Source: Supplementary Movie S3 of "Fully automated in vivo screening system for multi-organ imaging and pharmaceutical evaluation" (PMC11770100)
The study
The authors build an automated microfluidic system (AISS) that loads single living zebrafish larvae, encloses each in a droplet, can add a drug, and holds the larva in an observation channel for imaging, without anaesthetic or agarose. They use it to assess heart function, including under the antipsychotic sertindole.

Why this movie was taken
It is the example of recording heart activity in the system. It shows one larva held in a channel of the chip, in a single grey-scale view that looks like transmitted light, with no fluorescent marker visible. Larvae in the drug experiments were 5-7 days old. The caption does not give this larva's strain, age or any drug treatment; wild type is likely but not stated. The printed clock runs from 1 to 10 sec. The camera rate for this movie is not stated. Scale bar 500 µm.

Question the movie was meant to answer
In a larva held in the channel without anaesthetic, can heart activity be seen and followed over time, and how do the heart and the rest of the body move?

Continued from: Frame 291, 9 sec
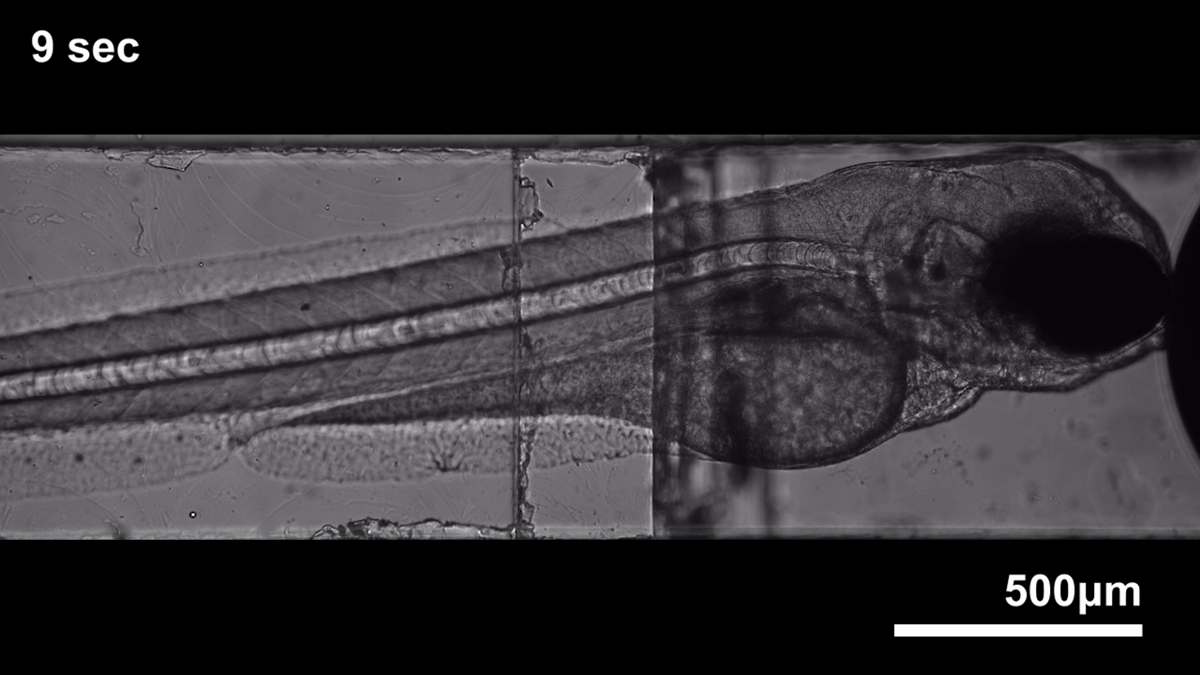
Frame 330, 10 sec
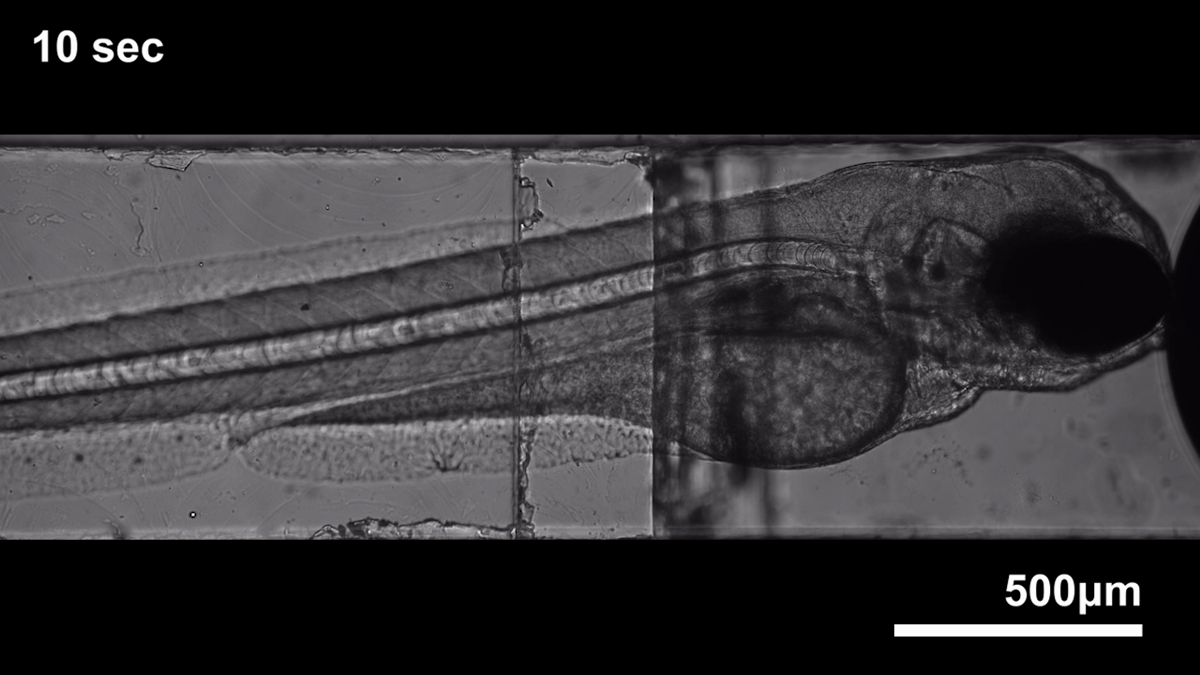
The heart is still pumping as the recording ends, and the larva remains at rest. In front of the yolk, the pericardial texture changes from dense bright speckle to sparser, coarser streaks with darker gaps. Both states have been seen before, so this is another phase of the same beat, as chamber walls and blood shift, rather than a new condition. The last full beats are about 0.37 seconds apart, slightly quicker than the average of 0.39 but within the range seen earlier, and each sends a surge down the aorta. Over the whole ten seconds no heart-region cycle lacks its surge, so pacemaker firing, conduction to the ventricle and heart-muscle recovery have probably all continued without a dropped beat.

The notochord, a small pigmented spot in the dorsal muscle and the fin fold hold their places, so spinal motor neurons are probably not driving a swimming bout. The pericardial outline stays compact.

The movie thus shows that heartbeat and blood flow can be followed without anaesthetic in a resting larva. It does not give the volume pumped per beat, the delay between atrium and ventricle, or how well recording survives a swimming bout.

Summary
A resting zebrafish larva keeps its myogenic heart beating and its blood circulating while its motor neuron-driven swimming muscles stay quiet. Known pacemaker cells at the venous inlet trigger heart-muscle calcium entry and shortening, followed by recovery and refilling. The heart region between yolk and lower head cycles about 25 times in ten seconds: one beat per 0.39 seconds on average, or about 2.5 per second if the clock is real time. Intervals range from 0.36 to 0.44 seconds, with no pause. In each cycle the ventral pericardial wall bulges outward by about three micrometres, then falls back as blood surges tailward in the dorsal aorta. Between surges aortic cells slow to a few tenths of a millimetre per second but keep going tailward. The vein beneath carries blood headward much more steadily, and cells also pass through vessels between the muscle blocks and in the brain. Every heart cycle has one aortic surge, so no ventricular beat is dropped. Trunk, notochord and ear shift by less than a micrometre throughout, so no swimming bout occurs.

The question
The movie answers most of the question. Heart activity can be seen and followed without anaesthetic for ten seconds, both in the heart region and downstream as pulsed aortic flow. The heart moves locally, with small ventral wall pulses, while head and trunk stay at rest. The bulge before each aortic surge fits filling followed by ventricular ejection. The atrial and ventricular outlines overlap, so chamber sizes, the delay between the chambers and the volume pumped per beat remain unknown. Peak aortic speed is also unknown, because cells blur during the surge. Rate and speed depend on the printed clock, since the camera rate is unstated. Because no swimming bout occurs, the movie does not test whether recording survives one. Drug treatment is unstated, so no drug effect can be inferred.

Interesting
First, the eye is densely pigmented, yet the trunk and yolk show almost no melanophores. This could mean a mitfa (nacre-type) pigment mutant rather than wild type: loss of mitfa affects neural crest pigment cells but spares the eye's pigment epithelium (PMC3489725). I am moderately sure; pigment-blocking treatment usually lightens the eye too. Strain records, genotyping or incident-light imaging would test it.

Second, the trunk vessels report the ventricle's output. One aortic surge per heart cycle means that a ventricle following only every second beat, as hERG blockers can cause in larvae (PMC7844309), should show as missing surges even where the chambers cannot be separated. The one-to-one match is well supported here; its use as a drug readout is my suggestion. Recording the same view before and after a hERG blocker, with a heart-muscle reporter such as myl7:GFP, would test it.

Third, the larva stays still for ten seconds while its beat intervals vary by about 6 per cent, a variation shared by heart and aorta. The stillness could be normal rest, immaturity, or swimming suppressed by confinement; the large yolk suggests youth. Stillness and variation are well supported, their causes are guesses, and part of the variation comes from the coarse frame spacing. Touch or light stimuli in and outside the channel would test responsiveness, and atropine with longer, faster recordings would test vagal control of rhythm.

